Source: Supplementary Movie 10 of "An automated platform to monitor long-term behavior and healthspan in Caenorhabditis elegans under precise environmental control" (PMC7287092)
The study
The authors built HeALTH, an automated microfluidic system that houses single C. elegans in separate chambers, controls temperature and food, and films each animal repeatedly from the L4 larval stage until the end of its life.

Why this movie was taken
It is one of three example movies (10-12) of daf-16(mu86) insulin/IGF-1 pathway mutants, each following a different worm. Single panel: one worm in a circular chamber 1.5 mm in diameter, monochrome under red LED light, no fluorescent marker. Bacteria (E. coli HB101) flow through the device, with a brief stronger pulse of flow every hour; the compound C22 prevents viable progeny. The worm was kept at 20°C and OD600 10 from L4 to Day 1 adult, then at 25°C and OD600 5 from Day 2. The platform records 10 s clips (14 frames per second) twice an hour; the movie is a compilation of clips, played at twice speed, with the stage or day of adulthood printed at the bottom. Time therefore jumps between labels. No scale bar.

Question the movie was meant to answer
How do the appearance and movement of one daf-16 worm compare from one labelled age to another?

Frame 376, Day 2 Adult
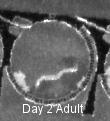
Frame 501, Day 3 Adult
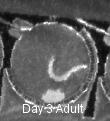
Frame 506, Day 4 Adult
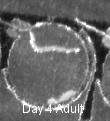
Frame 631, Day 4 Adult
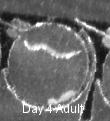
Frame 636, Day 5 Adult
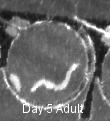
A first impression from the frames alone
Wall masses are relocated between clips while the worm is active and stop moving when it stops. The frames show the bright masses in a new place or shape at most label changes. There are two clumps on Day 2, one at another part of the wall on Day 3, a spread mass on Day 4, a clump on the opposite side on Day 5 and small remnants on Day 6. Rearrangements continue through about Day 13-14. From Day 14 to Day 16 they keep nearly the same arrangement, as does the worm from Day 15. The notes mostly credit hourly flow pulses for the relocation, but pulses should continue after the worm stops. Inference: the worm itself may do much of the moving, so debris displacement would record activity between clips. It would then suggest hidden activity around Days 9-11, when the clips look almost still, and put the lasting loss near Day 14. Alternatives are masses that become sticky with age or flow that weakens as the chamber clogs.

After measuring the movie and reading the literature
Worms can shift loose egg-like clumps while filmed
In a worm's small flow chamber, pale clumps (probably its laid, non-viable eggs) lie in new places on most early days and stay put at the end of life; two other movies show loose clumps shifting as the worm moves, but whether worm or flow does most of the moving, and whether clumps reveal unseen activity, is untested.

What cannot be tested comes first. These movies contain no worm-free chamber, no large clump beside a dead worm and no pulse times, so the shares of worm and flow are not measured, and hidden activity is not shown.

The observation is real. After chamber alignment, pale clumps occupy a new place or shape at 5 of 6 label changes from Day 2 to Day 8. At Day 7 to 8 the main clump stays within 2 pixels although the worm changes pose. Residual pieces rearrange until about Day 13-14. From Day 14 the worm-masked wall pattern repeats at 0.84 and then 0.96, against 0.25 or less for Days 1 to 7. Early relocation is seen in 5 of 5 other movies opened. The clumps are probably laid eggs stopped by C22 (inferred).

Can the worm move them? In this movie, 5 of 5 wall masses stay within 0.1 pixel during ten-second clips; across four movies 14 of 18 stay within 0.3 pixel, and the others move 0.4-1.2. Clumps free of the wall behave differently. In Movie 1, Day 2, a clump drifts about 4 pixels with the worm close by and is displaced as the worm crosses it. In Movie 2, Day 3, one shifts 5 pixels, about 0.1 mm, reversing slightly with the worm's swings though the worm is 11-50 pixels away. Contact and stirred fluid are plausible; steady flow could add drift. This supports part of the first reader's idea in 2 of 5 other movies, both wild type, not in this daf-16 worm.

Does stillness of debris mark the loss of activity? Two of 5 other movies agree (Movies 11 and 2). In Movie 1 small debris appears rearranged under a still worm from Day 20 to 24, though its similarity, 0.71-0.89, overlaps this movie's 0.84. Two are uninformative. Bacterial haze grows at about the same time as the worm stops, so weak flow or sticking is confounded with it. The worm's final stillness is also built in by the two-day death rule.

Hidden activity on Days 9-11 needs no debris: pose differs at 4 of 4 label changes from Day 8 to Day 12, although pulses could shift a passive worm.

The paper plots worm decline but no account of clump position was found. Late activity missed by machines is known. I favour a mixed cause, about 65%.

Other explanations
1. Worm is the main mover and displacement records activity: about 20%. For: clumps shift in clips as the worm moves (2 of 5 other movies), relocation ends with the worm (this movie and 2 of 5). Against: Day 7->8 exception; Movie 1 late debris; 0.3 px or less in 14 of 18 wall masses. 2. Flow alone, late arrest from stickiness, wedging, smaller pieces or weaker flow: about 15%. For: bacterial haze fills much of the chamber in Movies 10 and 11 from Day 10-14 and in Movie 4 from Day 13, confounded with the worm's stop. Against: in-clip movement tied to worm swings in Movies 1 and 2. The mixed cause and these two add to 100%. 3. Turnover, not movement: eggs flushed away and new ones laid elsewhere between clips; not excluded on Days 1-5, since masses are not followed for 24 h. 4. Imaging artefact: rejected for relocation by alignment and in-clip stability; the label still hides some bottom pixels. 5. Selection: animals are scored dead after two days without movement, so the worm's final stillness is built in; debris stillness is not.

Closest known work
Nearest opened: PMC7660079 (passages): lifespan machines use pose change as the death criterion, late worms barely move though alive, and vibration improves scoring. Same problem of missed late activity; differs in using the worm itself, not debris. PMC10544340 (passages): C22 leaves unhatched eggs around adults on plates; no displacement measured. PMC7287092 (source, passages): same device, no clump tracking. PMC6778082 found, not opened. Three searches found no use of egg or debris displacement as an activity record. Left as new: only the unreported observation that clumps relocate daily and that worms can shift them in this device.

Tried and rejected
My first version said no clip shows the worm carrying a mass and that all masses sit on the lower arc; inspecting early days of Movies 1 and 2 disproved both, and they are withdrawn. Boundary detection falsely split Day 12 at frames 1557-1561, a brief whole-field jerk, also in Movie 11. First registration run gave no output, repeated in a check. A component cutoff at y<97 was too strict, redone in a check. Unmasked wall similarity mixed worm and debris, replaced by; it still includes wall and haze, so no threshold separates fixed from moved debris. In a check a small 26 px object at (35, 32) is a fixed feature near the inlet, not the clump, and was ignored.

